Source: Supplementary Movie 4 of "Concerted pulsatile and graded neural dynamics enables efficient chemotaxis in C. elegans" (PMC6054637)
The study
The authors ask how single chemosensory neurons of C. elegans encode smooth changes in the attractant odour diacetyl, and how this relates to navigation. Young adult worms are held in a microfluidic chip with the nose in a flow channel; levamisole is normally added to reduce movement.

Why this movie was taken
One worm receives a diacetyl gradient described as exponential, so that its rate of change varies with time. Top left: green channel, the calcium sensor GCaMP (brighter when calcium rises), used to measure an AWA sensory neuron; the neuron is not labelled in the frames. Bottom left: red channel, rhodamine mixed with the diacetyl to report its concentration. Top right: GCaMP fold change (blue) and measured concentration in µM (red). Bottom right: measured concentration alone. Full curves are drawn from the start; a vertical black line marks current time on an axis of 0 to 25 min. Imaging was at about 1.4 frames/s with a 40× objective. No scale bar. The exact strain is not stated for this movie.

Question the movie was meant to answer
How does AWA calcium activity relate to the rate at which diacetyl concentration changes?

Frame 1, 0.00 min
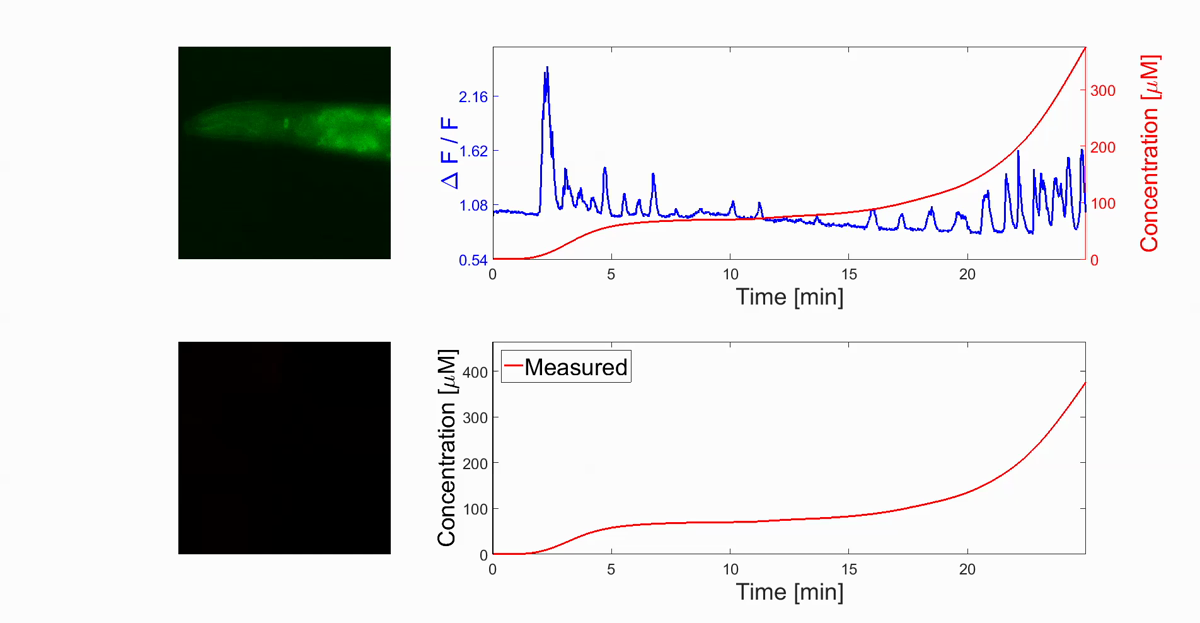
The system is the olfactory neuron AWA in the head of a young adult worm, one of a left-right pair whose sensory cilia reach the nose tip. From other work, diacetyl binds the receptor ODR-10 on these cilia, and G-protein signalling opens the TRPV channels OSM-9/OCR-2. The resulting depolarisation recruits voltage-gated calcium channels, so GCaMP reports excitation, though more slowly than voltage changes. AWA drives attraction, but a worm climbing a gradient must detect change above a background that itself keeps growing, which requires adaptation. This stimulus tests that by letting concentration and its rate of change diverge: the plotted odour rises, nearly plateaus at about 70 µM, then climbs ever faster to about 375 µM.

At time zero AWA is unstimulated and at rest. The rhodamine channel is dark, measured diacetyl is near zero, and the trace sits flat at about 1.0, so it is effectively fluorescence relative to baseline. In the tapered head, a small compact spot stands out, possibly the AWA cell body, though nothing labels it. The broad, granular glow behind it is probably largely gut autofluorescence and should not be read as neuronal calcium. The later pulses are already drawn, but they have not yet happened.

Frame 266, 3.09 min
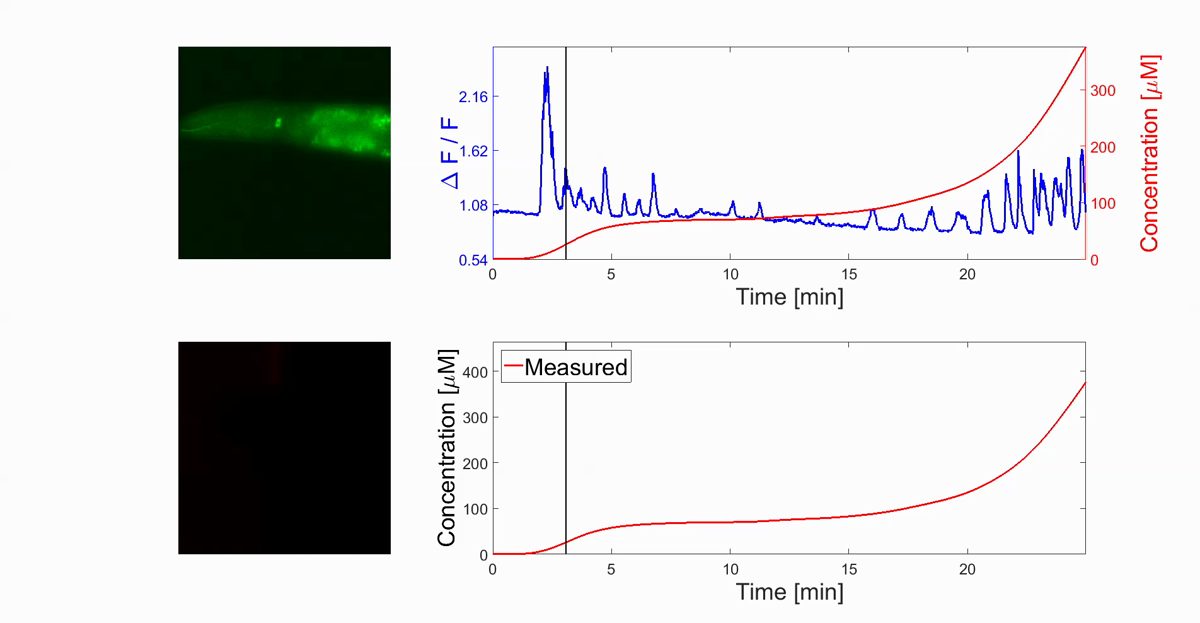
AWA has fired its first calcium pulse and then largely shut it off while diacetyl was still rising. GCaMP stayed flat as the first odour arrived, then shot up from about 2 min, with only about 6 µM measured, to nearly 2.5 times baseline. It fell back close to baseline by about 2.8 min. A second pulse, only about 1.4-fold, has just peaked at roughly 25 µM.

The fall cannot reflect loss of stimulus, because concentration and its slope were both increasing, so AWA adapts within tens of seconds. The smaller second pulse suggests that the neuron recovers excitability but needs more drive, and that pulse size does not simply follow the absolute rate, which rose from about 15 to 21 µM per minute between the two peaks. Relative to the odour already present, the rate fell from roughly 170% to 90% per minute, so proportional sensing could contribute. So could desensitised ODR-10/TRPV signalling or inactivated calcium channels; the recording cannot separate them.

The compact spot brightened with the first pulse, strengthening its identification as AWA. The thin process toward the nose, probably its dendrite and only faint at rest, brightened with it, as did a fine curved process beside the soma, probably its axon, so the calcium rise was not confined to the cell body.

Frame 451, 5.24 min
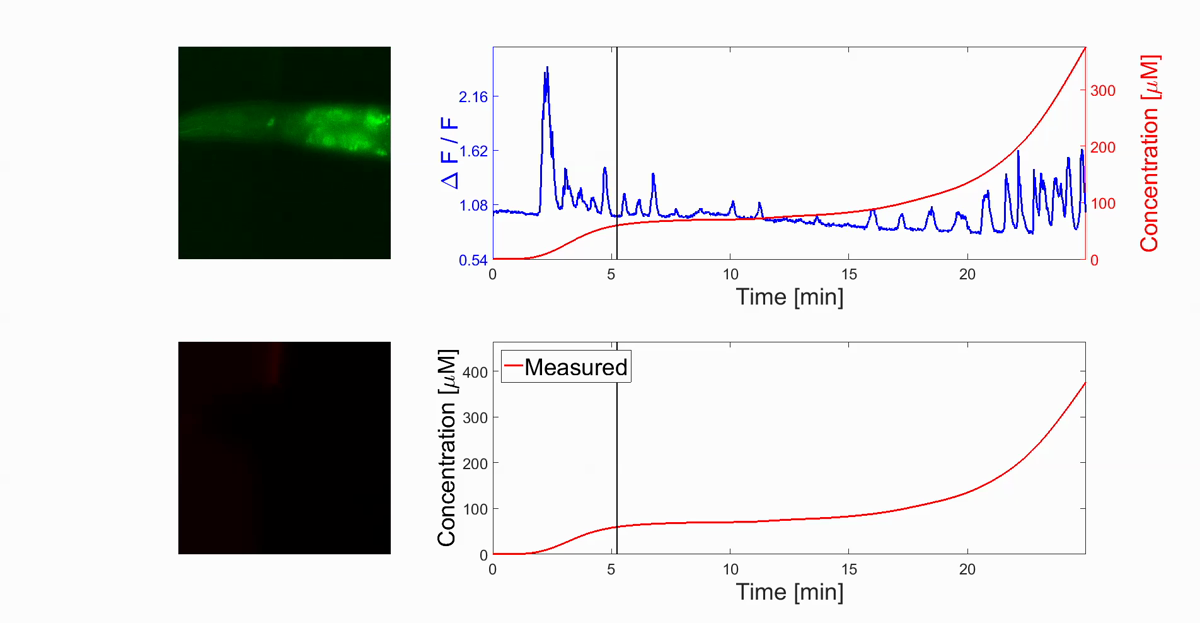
AWA has settled into a train of separate calcium pulses while the odour climbs smoothly from about 25 to 60 µM. After the 1.4-fold pulse, GCaMP peaked near 1.25 and then 1.15, then rose again to about 1.45 at roughly 4.7 min, with peaks some 30 to 40 s apart. It is now back at baseline, and the soma and its process are dim. The worm's head has edged forward, carrying the nose tip out of view, but the soma stays in view and dims in step with the trace, so the fall is a real drop in calcium signal.

Because the stimulus is smooth, the rhythm probably arises from cycles of excitation, calcium-dependent or channel-level shutdown, and recovery, within AWA or its circuit. Baseline calcium at 60 µM shows that AWA does not report absolute concentration.

The late, larger pulse came as the odour's rise was slowing, which weakens my earlier suggestion that the adapted neuron needs more drive. Fuller recovery could explain it, since calcium had returned to baseline beforehand. So individual pulse height does not read out slope directly; any rate code would have to be averaged or history-dependent.

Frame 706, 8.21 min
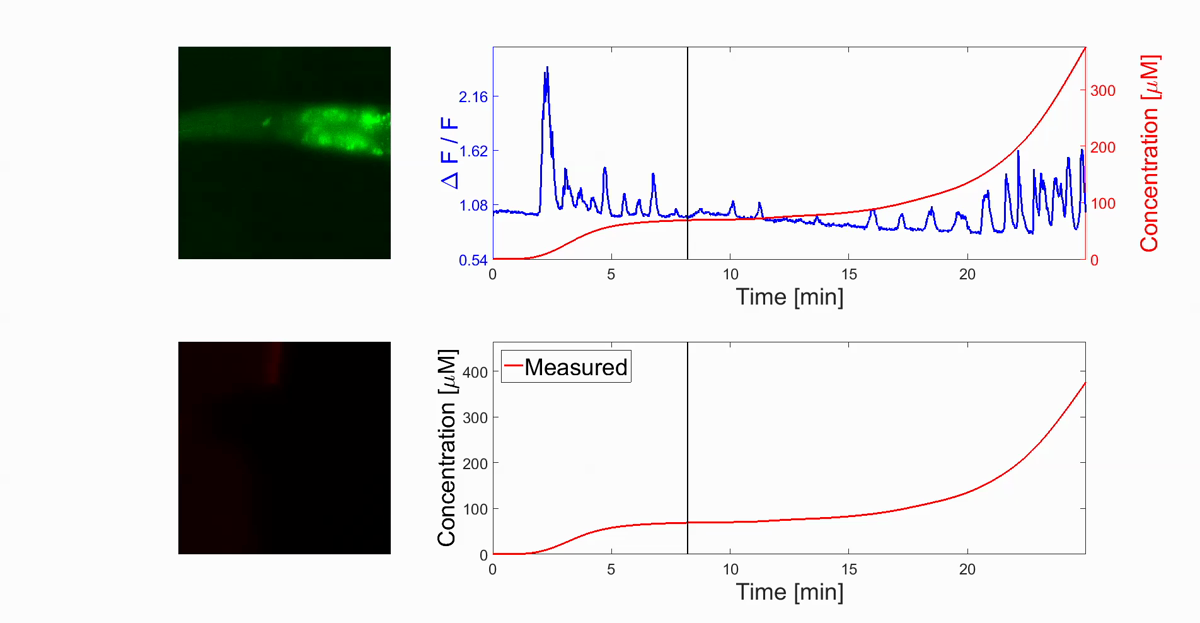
AWA is falling silent as diacetyl levels off, although the odour is at its highest concentration so far. While measured diacetyl crept from about 60 to nearly 70 µM, the neuron fired pulses of roughly 1.2-fold at 5.5 min, just over 1.1 at 6.2 and 1.4 at 6.8. Only a bump barely above baseline followed near 7.7 min, and GCaMP is now flat near 1.0, with the soma dim.

This favours a neuron driven by odour change: once the rise nearly stops, adaptation probably cancels the sustained receptor input and depolarisation no longer reaches the threshold for a calcium pulse. The 1.4-fold pulse on a shallow slope suggests a regenerative, threshold-like response whose size is set partly by the cell's own state.

Recovery time alone no longer explains pulse size: the 1.2-fold pulse followed a longer gap than the 1.4-fold one. Calcium left by the preceding pulse may matter. Slow desensitisation could also cause this silence; a renewed rise will help test that.

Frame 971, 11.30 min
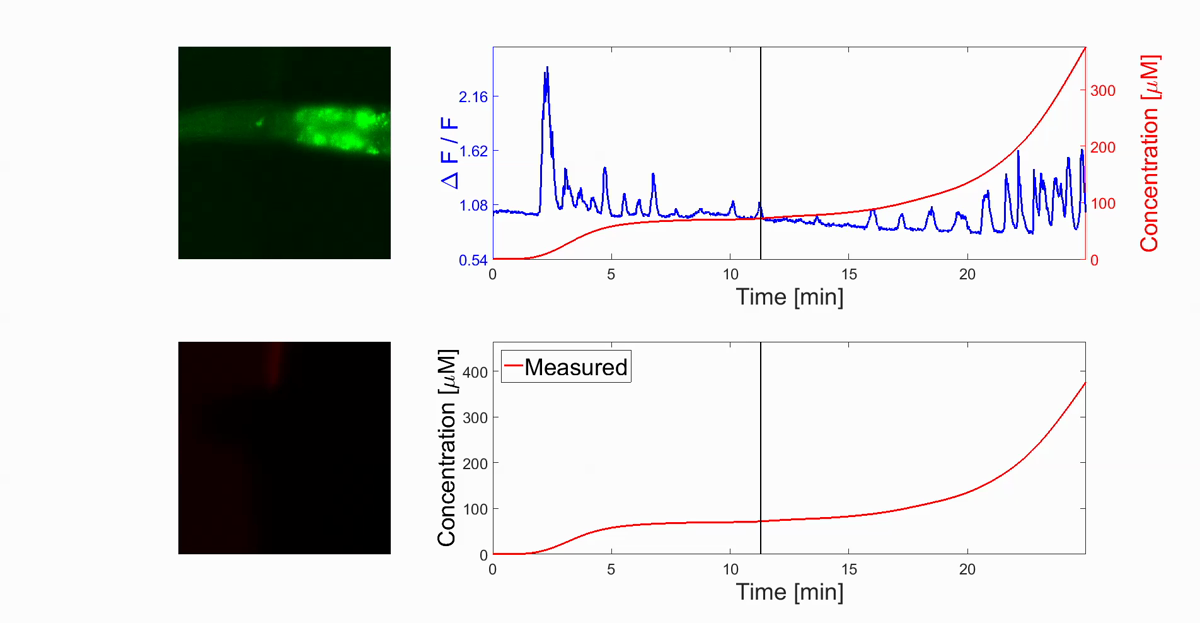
AWA is nearly quiet but still excitable while diacetyl stays almost flat, rising only from about 69 to 72 µM; the rise stood still near 9 min and resumed gently after 10 min. GCaMP shows a slow hump barely above baseline near 8.7 min, then two small, brief pulses near 10.1 and 11.2 min, each peaking at only about 1.1. My "falling silent" was therefore too strong: pulsing has become sparse and weak, with gaps of a minute or more instead of 30 to 40 s.

Sustained odour probably still occupies receptors on the cilia, but adaptation leaves depolarisation mostly below the level that triggers a large calcium pulse. The two pulses could be occasional threshold crossings, driven by the very shallow rise or by spontaneous membrane or circuit fluctuations. The head slid forward just before the 8.7 min hump, so that hump may be partly movement, but the head held still through the two pulses, during which the soma itself brightened. They argue against complete desensitisation, but a partial loss of sensitivity remains possible.

Between pulses the trace has slipped to about 0.95. Resting calcium may have fallen slightly, but photobleaching would look the same.

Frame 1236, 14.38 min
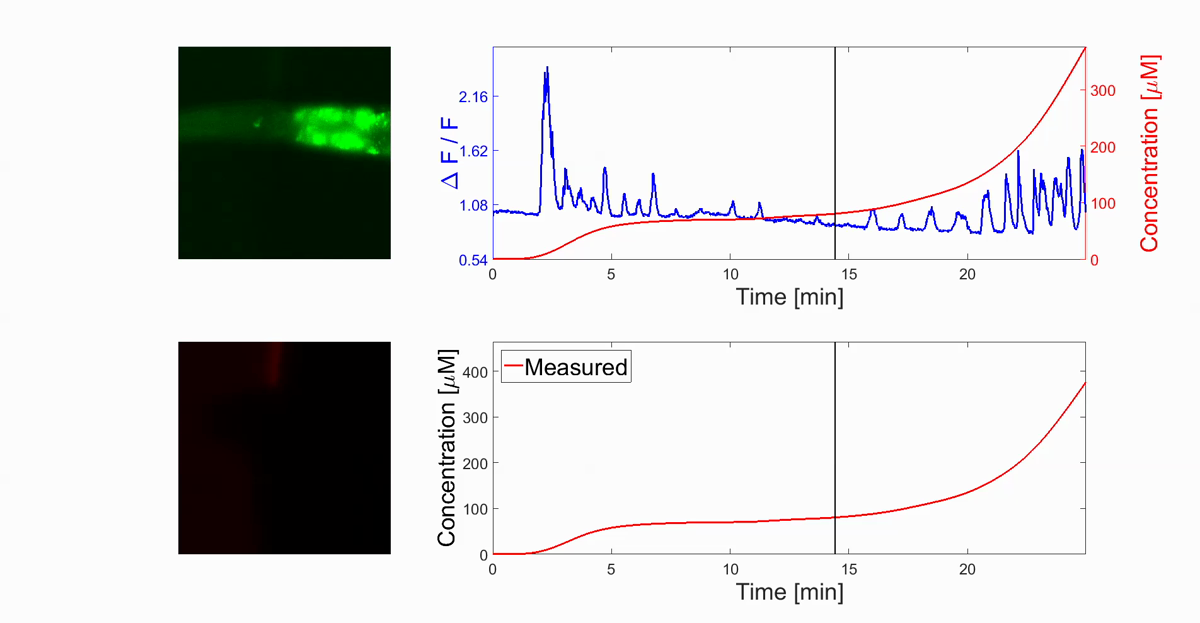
AWA is at its quietest so far, even though diacetyl is rising more steeply again, from about 72 to 80 µM. After the small pulse at 11.2 min, GCaMP shows only a weak bump near 13.6 min, under 0.1 above its local baseline.

The odour is now rising roughly two to three times faster than in the previous interval, yet AWA pulses less. This weakens my suggestion that the shallow rise drove the small pulses near 10 and 11 min; spontaneous fluctuations become more plausible. A similar slope near 6.8 min, also similar as a fraction of the background, accompanied a 1.4-fold pulse, so prolonged exposure has probably desensitised ODR-10 signalling or raised the threshold for calcium-channel recruitment. The drive may therefore still be subthreshold for this adapted cell.

The baseline has slid to about 0.87, but the head tissue around AWA has dimmed too, and the resting soma stands out from it almost as clearly as at the start. A fall in resting calcium is therefore not needed; bleaching or a focus change across the head could explain the slide. The gut glow has brightened meanwhile, which argues against a general loss of illumination.

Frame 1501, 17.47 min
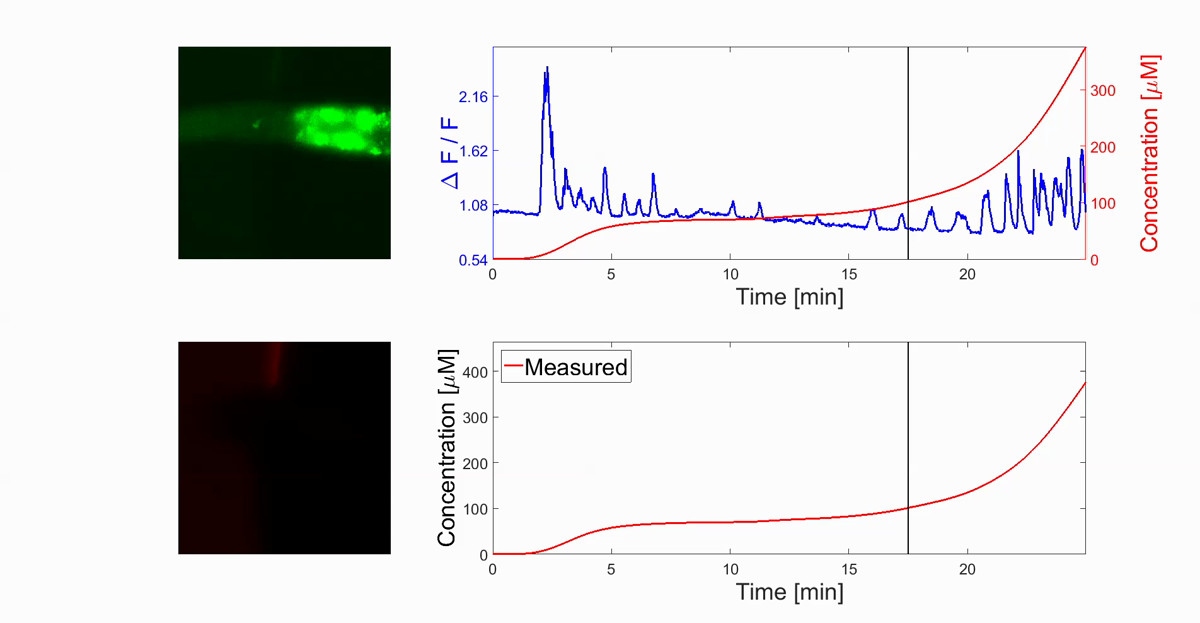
AWA is pulsing again as the odour rise speeds up. Diacetyl climbs from about 80 to just over 100 µM, its slope roughly tripling over the interval, from 3 to 10 µM per minute. AWA first stayed quiet, then fired near 16.0 and 17.3 min, each about 0.15 to 0.2 above a local baseline of 0.82 to 0.86. It is now back at that baseline, and the soma is dim.

This is the test I was waiting for: pulsing resumes as change quickens, after almost five minutes with only one weak bump, so the plateau quiet was not a complete loss of responsiveness. Probably the steeper rise now outpaces adaptation and depolarisation again reaches the threshold for a calcium pulse. But these two pulses are about as tall, and as widely spaced, as the pair near 10 and 11 min, so they could still be spontaneous.

The pulses are smaller than several early ones and over a minute apart. Between 5.5 and 6.8 min AWA fired every 30 to 50 s although the odour rose no faster than this, either in µM per minute or as a fraction of the background. Partial desensitisation therefore fits better than fractional sensing alone. GCaMP bleaching may also shrink apparent amplitude.

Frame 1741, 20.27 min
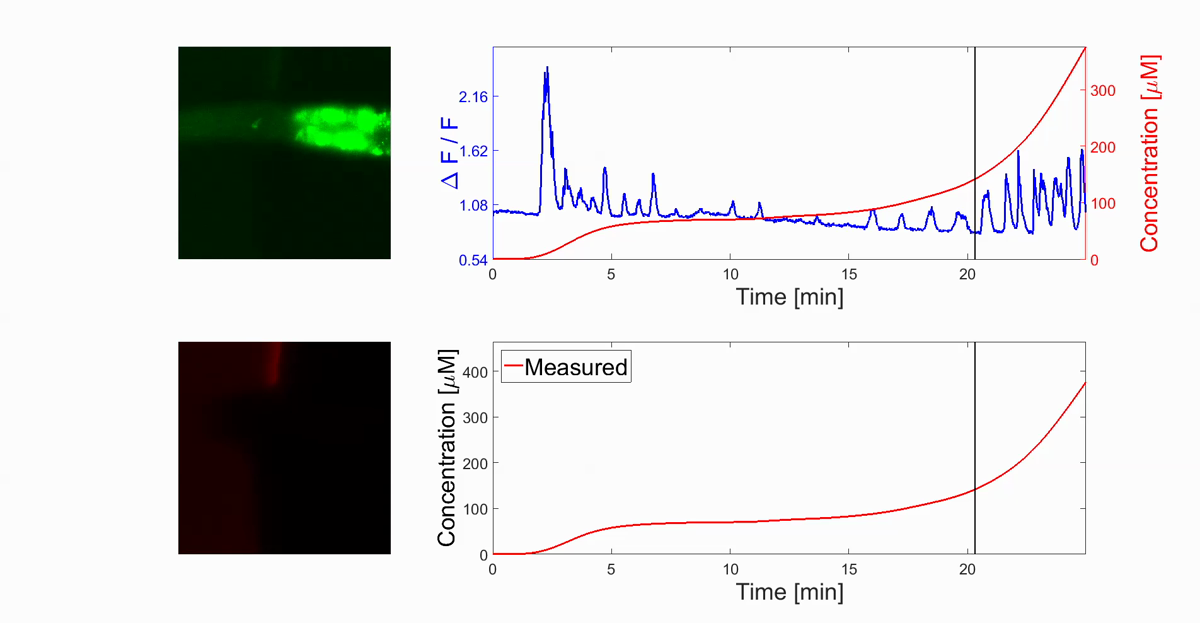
AWA has settled into a slow, fairly regular rhythm, firing about once every 70 s as diacetyl climbs from just over 100 to about 140 µM at an increasing rate. GCaMP peaks near 18.5 min, about 0.25 above a local baseline of 0.8, then near 19.6 min, about 0.2 above it. This second event is broader, lingering on a shoulder before calcium drops back; the soma is dim now.

Four similarly spaced pulses since 16 min make my spontaneous-fluctuation alternative less likely. Probably the rising odour repeatedly brings the cell to threshold, and shutdown resets it each time. The shoulder could be prolonged calcium entry or two merged events.

The slope at these two pulses, about 12 to 17 µM per minute, matches that between 4.2 and 4.7 min, when pulses came about 30 s apart. AWA therefore does not read absolute slope alone. Fractional change, 11 to 13% per minute here against 20 to 30% then, could account for that difference, but not for the 30 to 50 s spacing at 5.5 to 6.8 min, when it was only 4 to 9%. History or cell state, such as lasting desensitisation, must also matter.

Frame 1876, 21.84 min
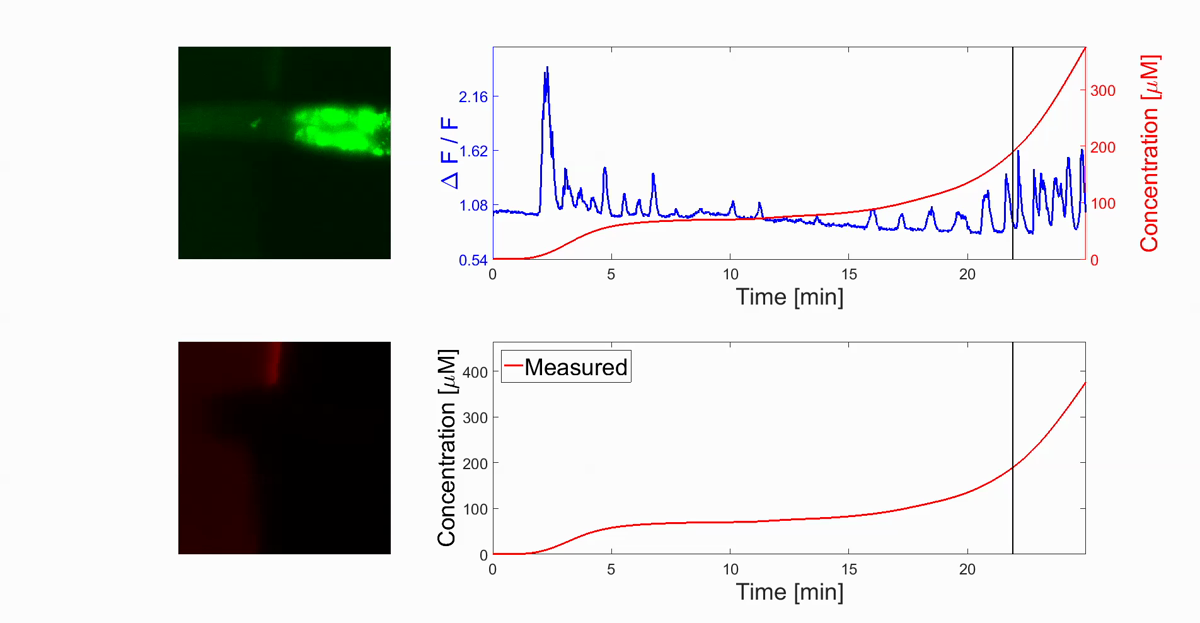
AWA is firing larger calcium pulses, and they are coming closer together, as diacetyl climbs from about 140 to 190 µM at roughly twice the previous interval's average rate. GCaMP peaks near 20.8 min at about 1.2, then near 21.65 min at about 1.4, from a local baseline of 0.8. The soma brightens with these pulses and is dim again as calcium falls. The gap shortens from about 70 to 50 s.

The second pulse is larger despite less recovery time, so stronger odour drive probably recruits more calcium-channel activity per cycle or opposes shutdown. The earlier small pulses were therefore not fixed by bleaching or irreversible desensitisation, although sensitivity may still be reduced.

Odour change now exceeds the early maximum in µM per minute, yet the rhythm remains slower than the early 30 to 40 s spacing. Fractional change, near 20% per minute, is lower than at 3 to 4 min but well above the 4 to 9% of 5.5 to 6.8 min, when pulses still came every 30 to 50 s. Neither measure of slope accounts for the slower rhythm by itself, so lasting adaptation remains the best explanation.

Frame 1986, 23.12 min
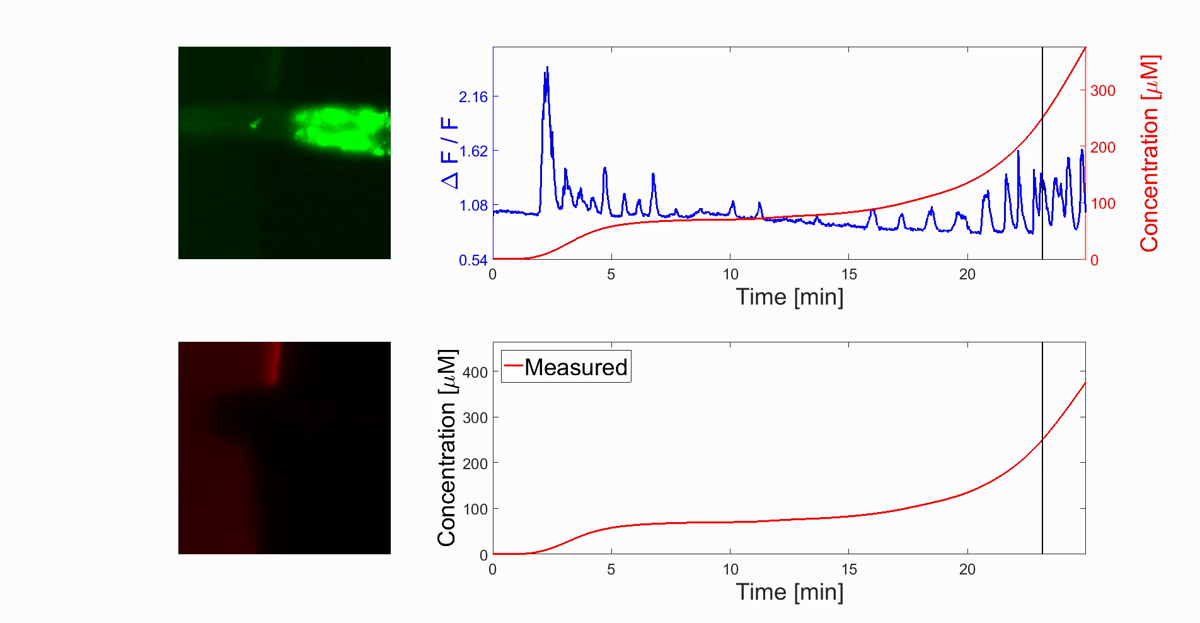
AWA is now firing at least as fast as in its early train, because diacetyl is rising more steeply than ever, from about 190 to 250 µM at nearly 50 µM per minute. GCaMP peaks at about 1.6 near 22.15 min, the largest pulse since the first, with the dendrite and the curved, axon-like process lit as well as the soma. It returns to its 0.8 baseline for a short pause, then jumps to about 1.4 near 22.8 min and again near 23.1 min, where the soma is bright now. Gaps run from about 40 s to about 15 s.

The last pulse starts before calcium has fully fallen, so stronger drive probably restarts excitation before shutdown is complete. Full return to baseline is therefore not required for a new pulse.

Fractional rise is 20 to 23% per minute, hardly more than in the previous interval, while the average absolute slope has grown by more than half, so the quickening here follows absolute slope somewhat better. Yet pulses came almost as fast at 5.5 to 6.8 min, when both measures were far lower. Adaptation built up over the exposure probably sets how much slope is needed, while the irregular gaps point to cell state or noise.

